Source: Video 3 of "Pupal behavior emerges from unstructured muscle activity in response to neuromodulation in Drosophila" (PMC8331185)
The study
The authors image calcium in the body muscles of intact fruit fly pupae during pupal ecdysis, a behavioural sequence at the start of metamorphosis performed inside the hardened case (puparium). They describe the behaviour muscle by muscle and test what neuromodulatory neurons do in it.

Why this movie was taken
It is part of the basic description of normal behaviour and shows one bout of activity from phase 1 (P1), seen from the side. The animal is hlk>GCaMP6s: muscles express the calcium sensor GCaMP6s (white, brighter when calcium rises). No neurons are silenced. The puparium was made transparent with thiodiethanol, and a fluorescence stereomicroscope recorded muscles on the side facing the objective. There is one panel. Printed labels (P1 Lift, P1 RollCon) are the authors' names for movements; the caption does not explain the white outline or which end is anterior. Images were taken at 2 Hz (0.5 s apart) and play at 10 fps; the clock runs from 0 to 24 s. Scale bar 250 µm.

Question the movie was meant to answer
During a P1 bout seen from the side, where and when does muscle calcium change, and how does the body wall move?

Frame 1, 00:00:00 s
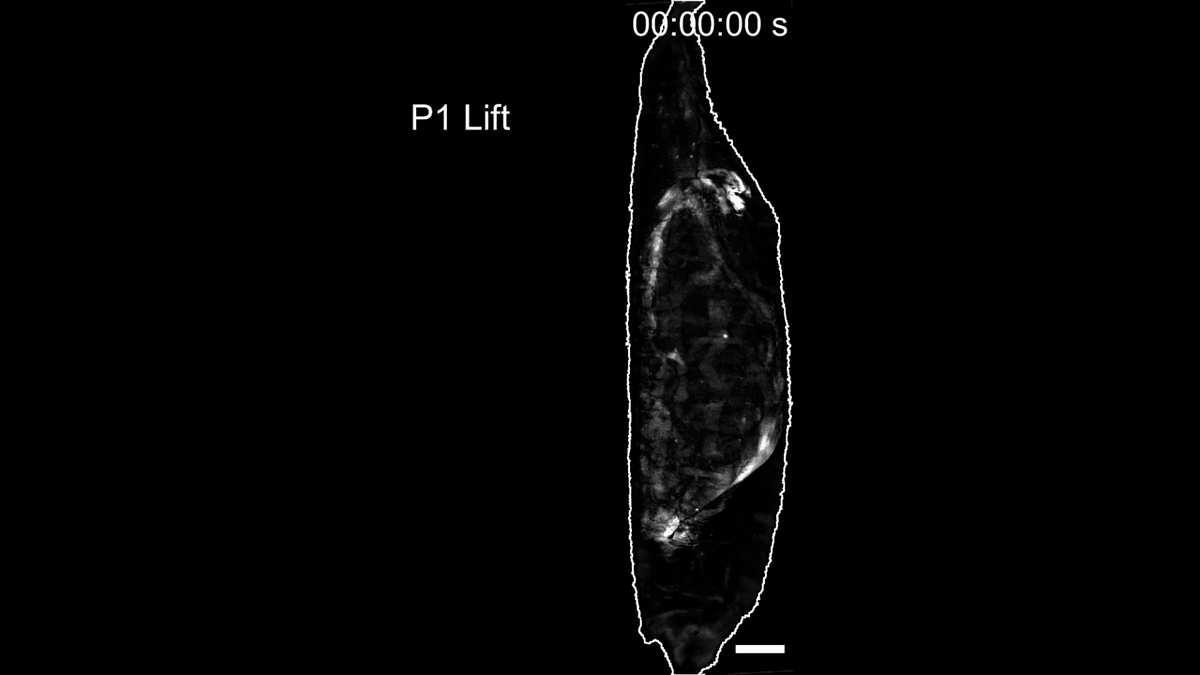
The body muscles of a fly pupa drive this system, pulling on a soft, fluid-filled body wall inside a rigid puparium. Motor neurons excite each fibre, calcium rises and the fibre shortens. Because the body fluid is nearly incompressible, shortening in one region should shift volume elsewhere. From other work, ecdysis-triggering hormone starts pupal ecdysis and recruits peptide neurons such as those releasing CCAP, which shape the motor programme as it advances through its phases toward head eversion. Here no neurons are silenced, so GCaMP6s should show the order in which muscles on the facing side are normally recruited during one P1 bout.

The animal is already in the movement labelled Lift. The strongest elongated signal lies in muscles along one edge near the lower end of the body, where the body wall slants away from the case. If the sloping upper face of the case is the anterior dorsal lid, these are posterior dorsal muscles, probably contracting to draw the rear of the body inward. Bright patches also mark both body ends, while mid-body fibres are faint, suggesting low calcium across most of the flank. One frame cannot separate active calcium from strong expression or overlapping muscle, so changes over time must decide.

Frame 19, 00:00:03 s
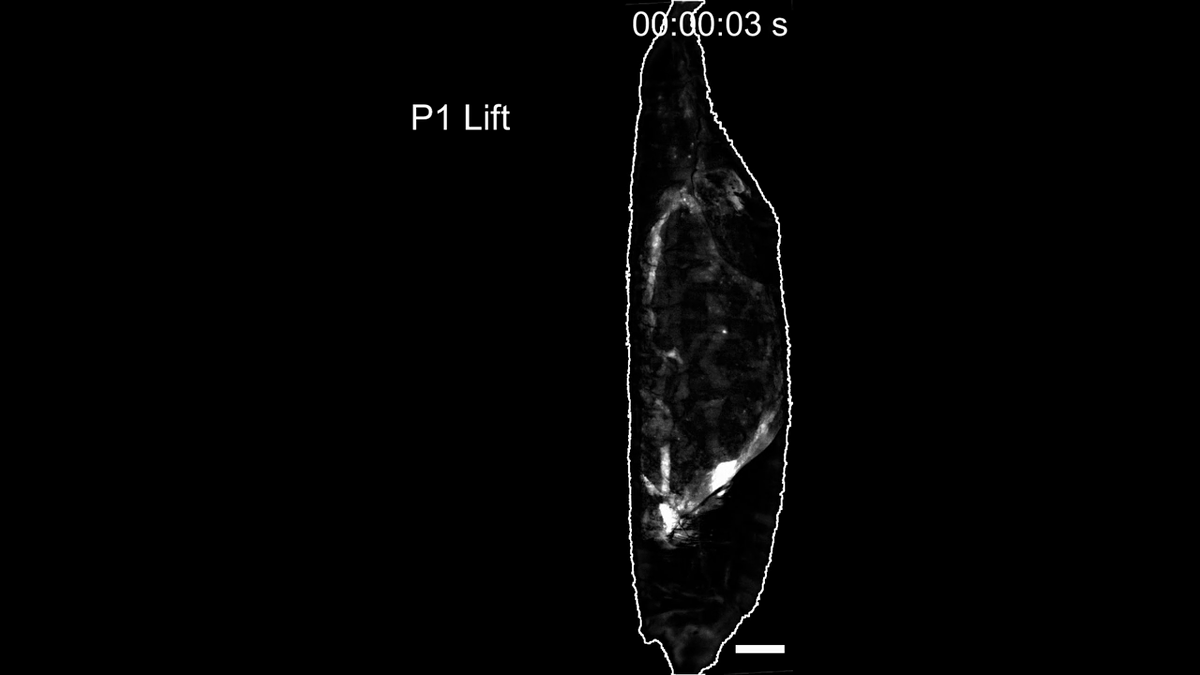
The Lift is intensifying at the rear: the animal recruits more posterior muscles, and activity on the presumed dorsal slope moves toward the tail. The fibres first bright at the upper end of this slope dim slightly, while a muscle group nearer the tip goes from faint to the brightest spot within about 2 s. It becomes a compact, bulging mass, probably fibres bunching as they shorten, and the posterior dorsal wall moves inward by roughly 70 to 80 µm. Calcium also rises at the tip and, from about 1 s, in a straight longitudinal fibre on the opposite, probably ventral, side, so dorsal muscles are not acting alone.

As the rear draws in, the front dorsal shoulder of the abdomen moves outward by a similar distance, with little calcium in the muscles there. Fluid squeezed forward from the rear probably inflates it, although recovery from an earlier contraction could add to this.

The anterior patch fades steadily over the 3 s but stays in place, suggesting falling calcium there. Most flank muscles remain faint, so recruitment is still regional.

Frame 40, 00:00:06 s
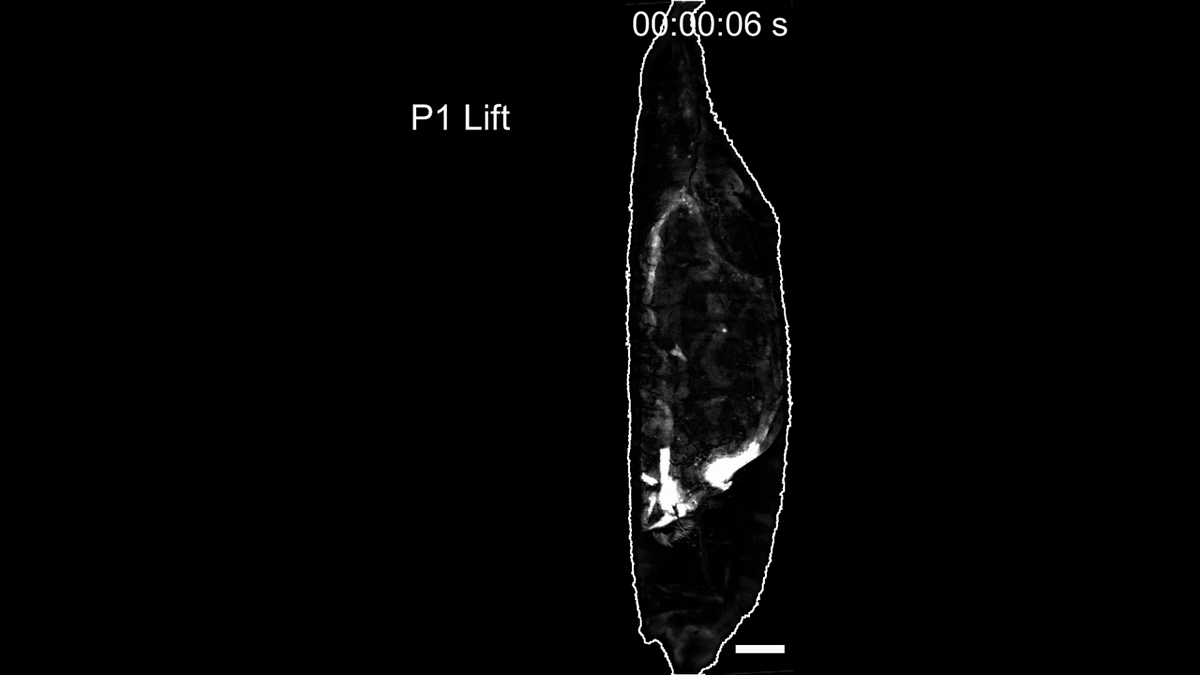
The Lift now recruits posterior muscles on both sides of the body. The straight ventral fibre reaches full display brightness by about 4 to 5 s, joined by a short oblique neighbour and, from about 5 s, by slanted fibres at the tail tip. On the dorsal slope, calcium stays high in the bunched mass and then spreads back up the slope from about 5 s, so the earlier tailward shift was not a lasting one-way progression.

The tail muscles draw closer to the ventral fibre, and the wall between the ventral and dorsal groups flattens, consistent with co-contraction pulling the tail inward and forward. Motor neurons to these posterior muscles are probably firing together, with staggered onsets. Saturation hides any further rise in the brightest fibres.

The flank stays dim and the anterior dorsal patch fades further, so strong recruitment remains confined to the rear, with no sign yet of activity spreading along the body.

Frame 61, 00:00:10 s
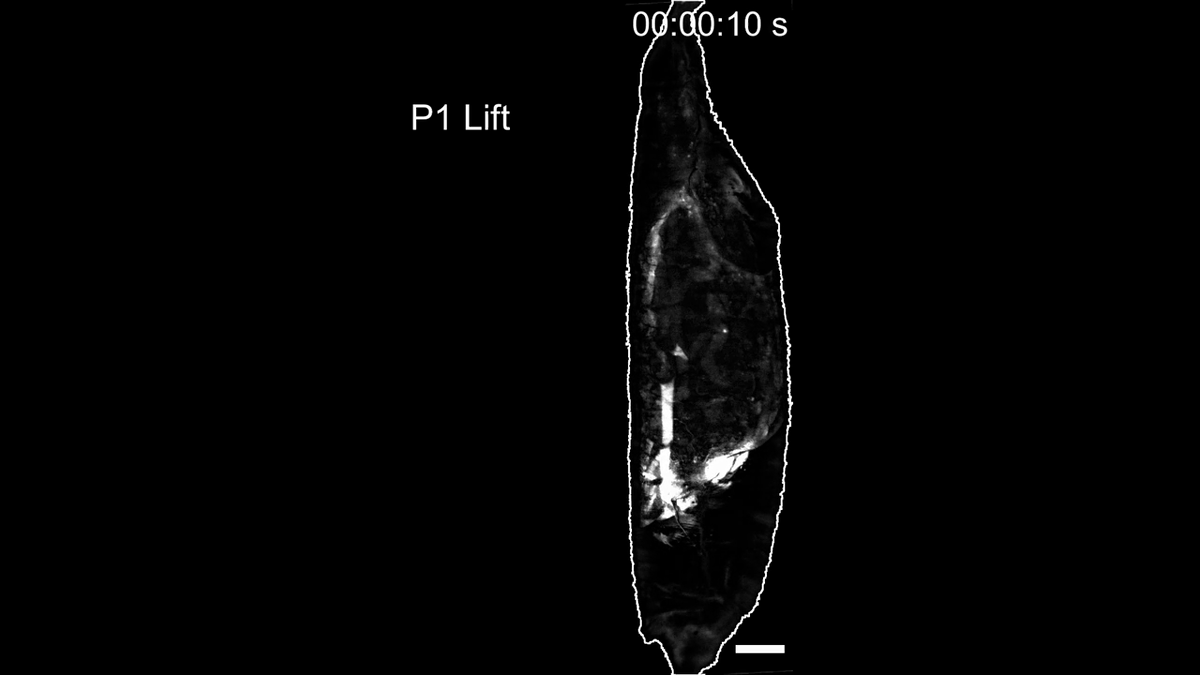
The Lift is now spreading forward along the presumed ventral side, as the animal recruits a second longitudinal fibre directly anterior to the one already active. This fibre is faint and curved at 6 s, then straightens and brightens over about 2 s until it nears full display brightness. It probably belongs to the next segment, because a narrow dark gap separates the two fibres, as expected where they attach at a segment boundary. Straightening with little further shortening suggests that it takes up slack and then holds tension against the posterior fibre, which stays bright. Its motor neuron is probably firing in a sustained burst, with GCaMP6s smoothing the rise.

On the dorsal slope, calcium falls at the upper end from about 8 s while the bunched mass stays bright and separates into strands. The slanted tail-tip fibres also dim, so some early-recruited muscles may be relaxing. The flank remains quiet, and this forward spread is so far limited to one ventral fibre.

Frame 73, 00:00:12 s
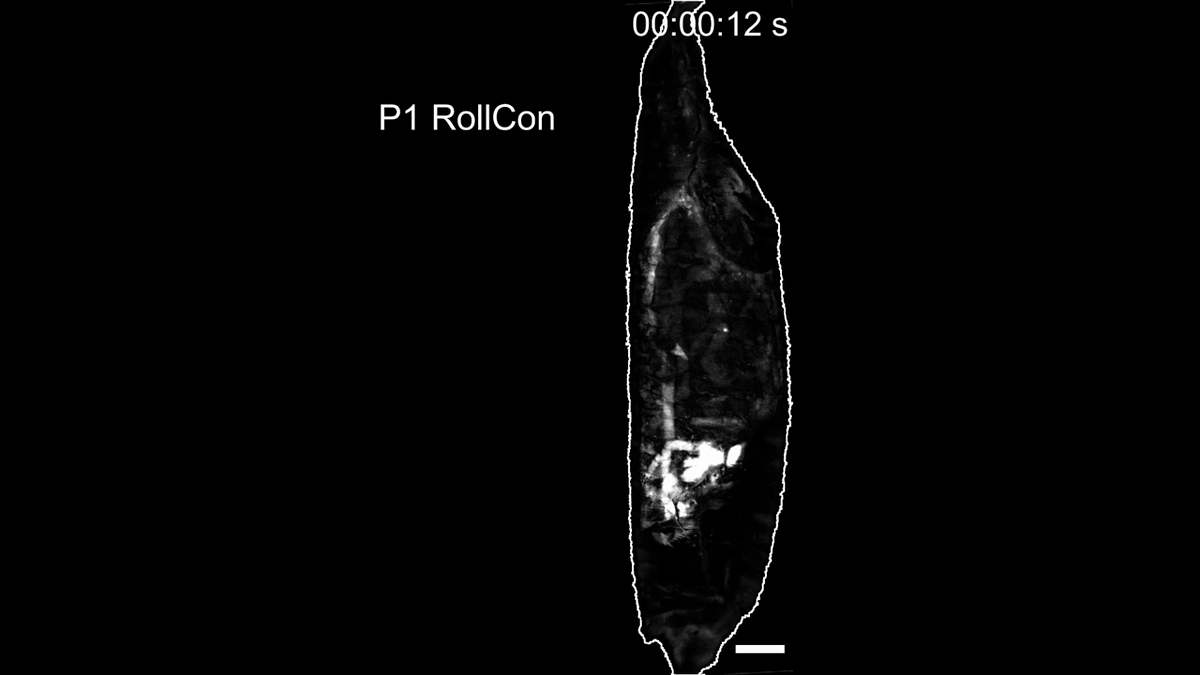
The animal has switched from Lift to RollCon, probably a rolling contraction, as drive shifts from the ventral longitudinal muscles to muscles on the posterior flank. The anterior ventral fibre dims first, from about 11 s, and its posterior neighbour partly follows by 12 s, so their motor bursts are probably ending. Both stay nearly straight, so calcium falls before visible lengthening.

Meanwhile the bunched dorsal group broadens across the flank into thick lobes. A transverse band joins it to the top of the posterior ventral fibre, brightening between about 11 and 12 s, and a fainter transverse fibre lights up just ahead, probably one segment forward. As they do so, the dorsal wall at this level draws away from the case by more than 100 µm, mostly within the last 0.5 s. Recruitment around the circumference, in probable lateral transverse muscles, would squeeze the segment in this way, whereas the Lift mainly pulled lengthwise. Dorsal muscles turning toward the objective could also contribute, but would not readily explain the ventral dimming.

The flank is therefore no longer quiet at the rear, though anterior segments remain dim.

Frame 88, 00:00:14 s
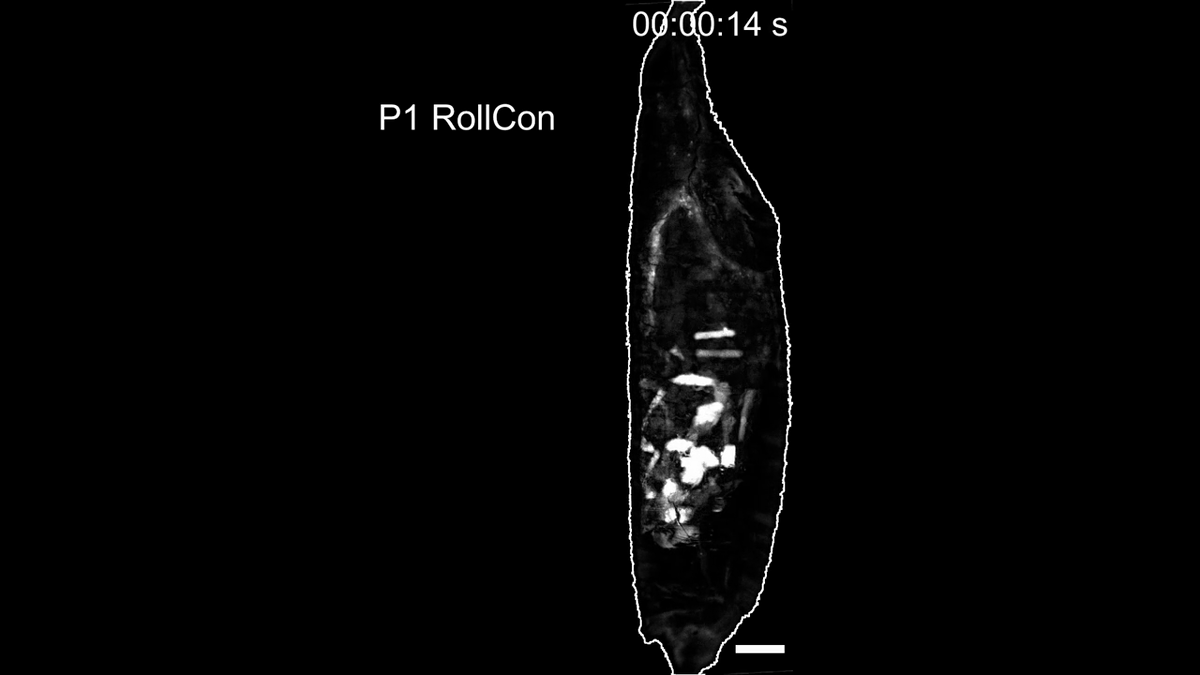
The rolling contraction is now travelling forward, as the animal recruits flank muscles segment by segment. The transverse fibres just ahead of the posterior lobes brighten first, then shorten to roughly half their length and thicken into a block. A transverse fibre near the probable next segment boundary follows at about 13 s, and a pair one segment further forward lights up between 13 and 14 s. This ordered forward spread, with marked shortening, favours true recruitment over muscles merely turning into view.

The dorsal wall beside the block is drawn in by about 13 s and the indentation moves forward with the transverse fibres. Longitudinal and slanted fibres at the dorsal edge brighten there only by 14 s, so they did not start the inward movement. Each segment is therefore probably squeezed around its girth before it shortens lengthwise, as motor circuits pass excitation forward. Oblique ventral fibres join in, while the anterior Lift fibre keeps fading. The posterior lobes stay bright, so the active zone is extending, with the thorax and head region still quiet.

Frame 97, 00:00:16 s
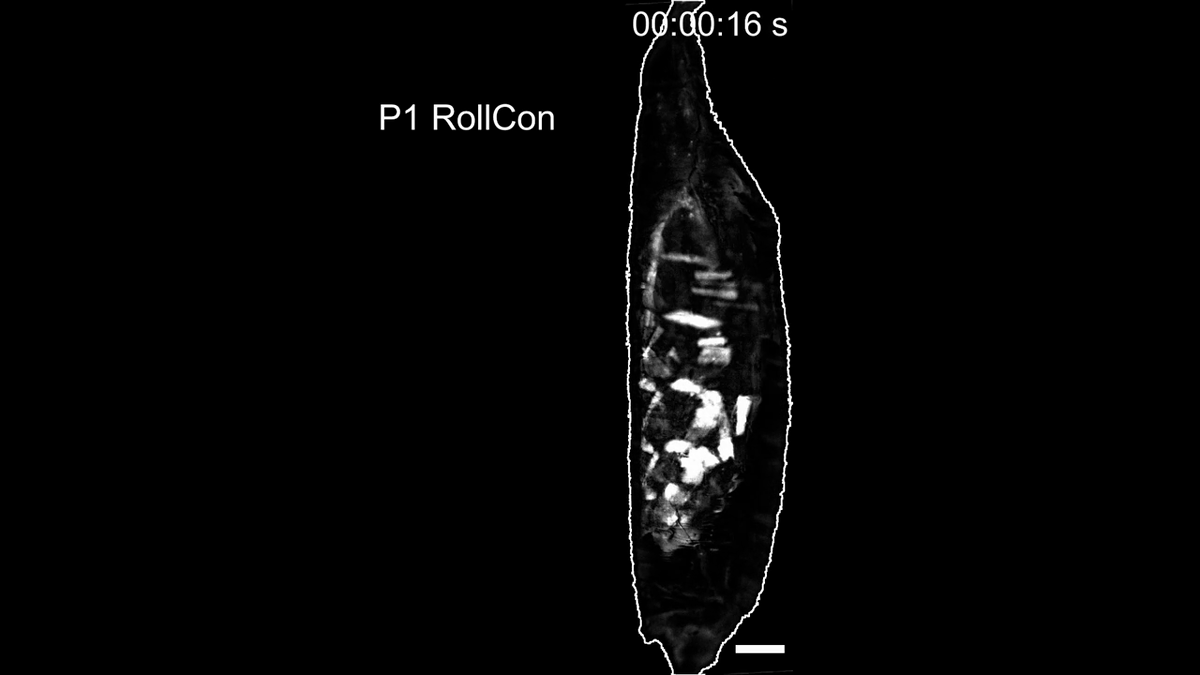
The rolling contraction advances about one more segment as the animal recruits the same transverse set again further forward. A third fibre fills in between the pair active at 14 s. A faint fibre then appears in the next set at about 15 s, just before the thick, spindle-shaped fibre behind that set, and by 16 s another boundary fibre lights up still further forward. This repeating layout suggests lateral transverse muscles between segment border muscles, with neighbouring segments overlapping in activity. Motor circuits in successive segments are probably being excited in turn.

The older pair shortens by roughly a quarter and shifts tailward, consistent with passive pull toward the contracting zone. Behind it, dorsal longitudinal fibres brighten, thicken and shorten, well after the transverse muscles at their level, supporting girth squeezing before lengthwise shortening. Ventral oblique fibres further forward also begin to brighten. The rear flank stays bright, but the tail end, drawn forward during the Lift, is sliding back as the ventral Lift fibres dim, so the tail is no longer being held up.

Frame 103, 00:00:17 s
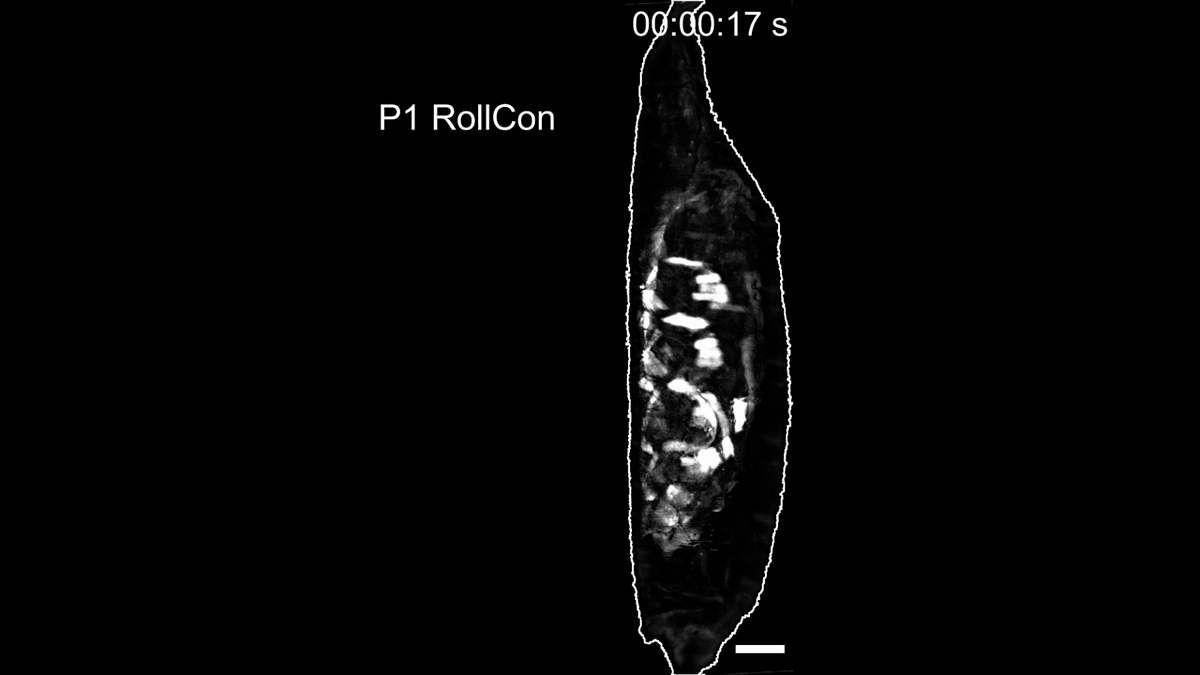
The rolling contraction now grips two forward segments fully while its rear begins to let go, so a true wave is travelling. In the forward set of transverse fibres, only moderately bright at 16 s, calcium climbs to display saturation within about 1 s and the fibres shorten and thicken; the segment border fibre ahead of them also brightens strongly. The ventral edge muscles at the same level rise with them. Dorsal longitudinal fibres of these two segments are only now appearing, still faint, again trailing the transverse muscles, and a very faint transverse fibre emerges one step further forward.

Ahead of the wave the body changes shape abruptly. Between 16.5 and 17 s the slanting crease from the front tip to the dorsal shoulder disappears and tissue rounds out beneath the sloping lid, with little calcium in the muscles there. Fluid pushed forward probably inflates the front, though tissue turning into view may add to it.

Behind the front, the flank lobes and their transverse band dim and open into curved strands, probably fibres relaxing while their neighbours still pull. Calcium is falling there, though residual tension could persist.

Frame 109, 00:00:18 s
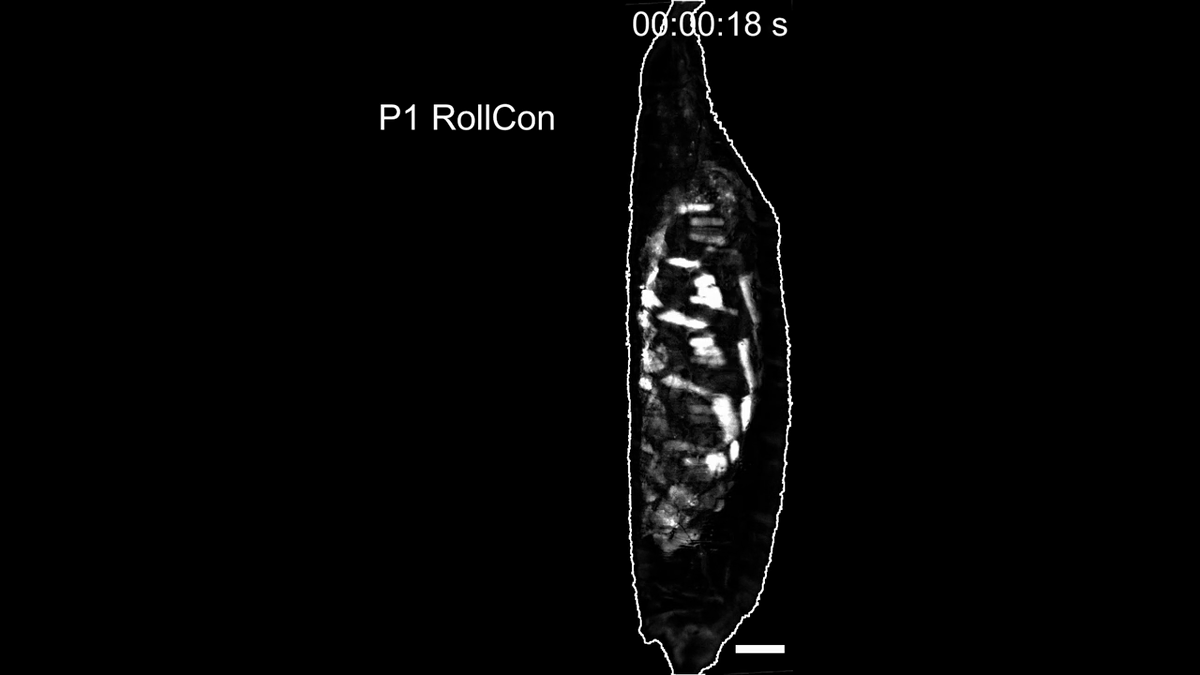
The rolling contraction reaches the most anterior abdominal segments in view, while each segment behind it passes from circumferential to lengthwise contraction. A new transverse set, barely visible at 17 s, lights up within about 1 s, its border fibre brightest, but these fibres have not yet shortened much. Dorsal longitudinal fibres in the two segments behind rise from faint to bright, the more posterior one first, so they again trail their transverse partners.

The same lag appears at shut-off. In the segment where curved strands had opened, the transverse fibres fade to dim, straight stripes and the border fibre dims, thins and lengthens, while the dorsal longitudinal muscle straightens and stays bright. The strands were therefore probably fibres buckled by neighbouring tension as well as relaxing. In the next set forward, the rearmost transverse fibre starts to dim. Staggered motor bursts probably let each segment regain girth as it shortens lengthwise.

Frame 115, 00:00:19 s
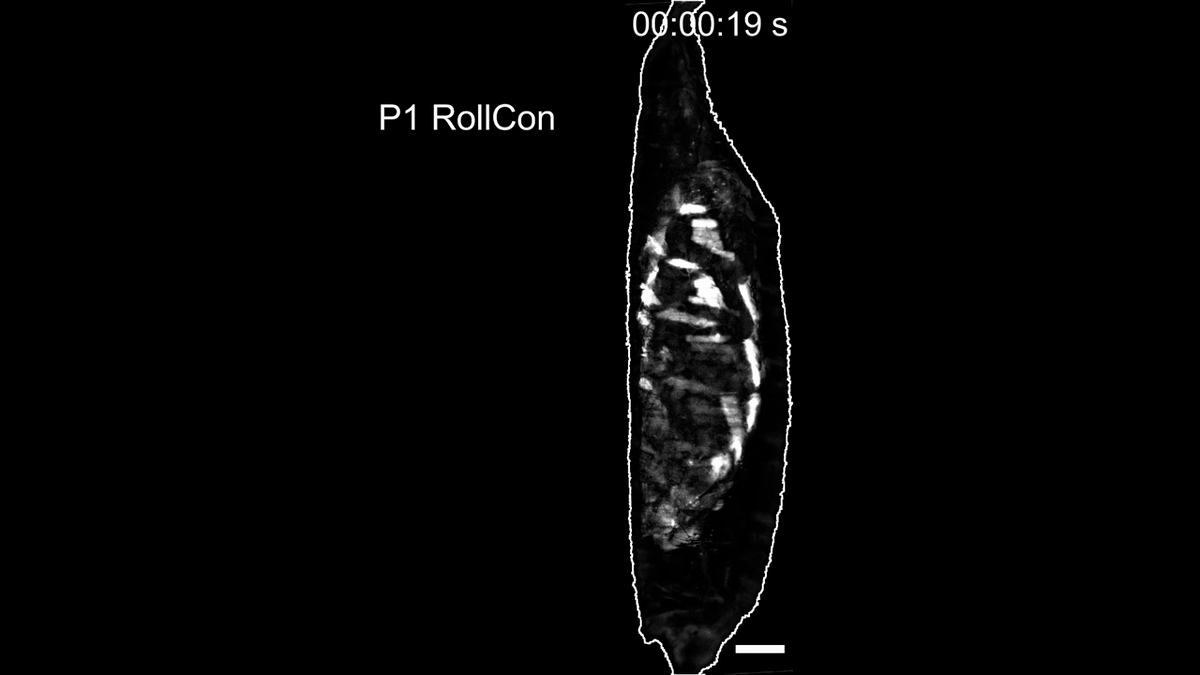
The relaxation edge of the rolling contraction now advances one segment while its front tightens in the most anterior abdominal set. There, the foremost transverse fibre climbs to full display brightness, its partners rise to intermediate levels, and the set and its border fibre shorten slightly, so the shortening awaited at 18 s has begun.

Two segments behind, the transverse set shuts off from rear to front: its posterior fibres fade and spread into long, dim stripes within about 0.5 s, while the foremost stays brighter but thins and lengthens. The border fibre ahead dims and stretches too. Fluid pressure and pull from neighbouring muscles probably re-extend them. The segment between remains fully clamped.

Dorsal longitudinal fibres over both segments brighten further, supporting the shift from girth squeezing to lengthwise pull. The broad longitudinal muscle behind them dims, so shut-off probably reaches the longitudinal group later, although the slimmer fibre along the dorsal edge beside it stays bright.

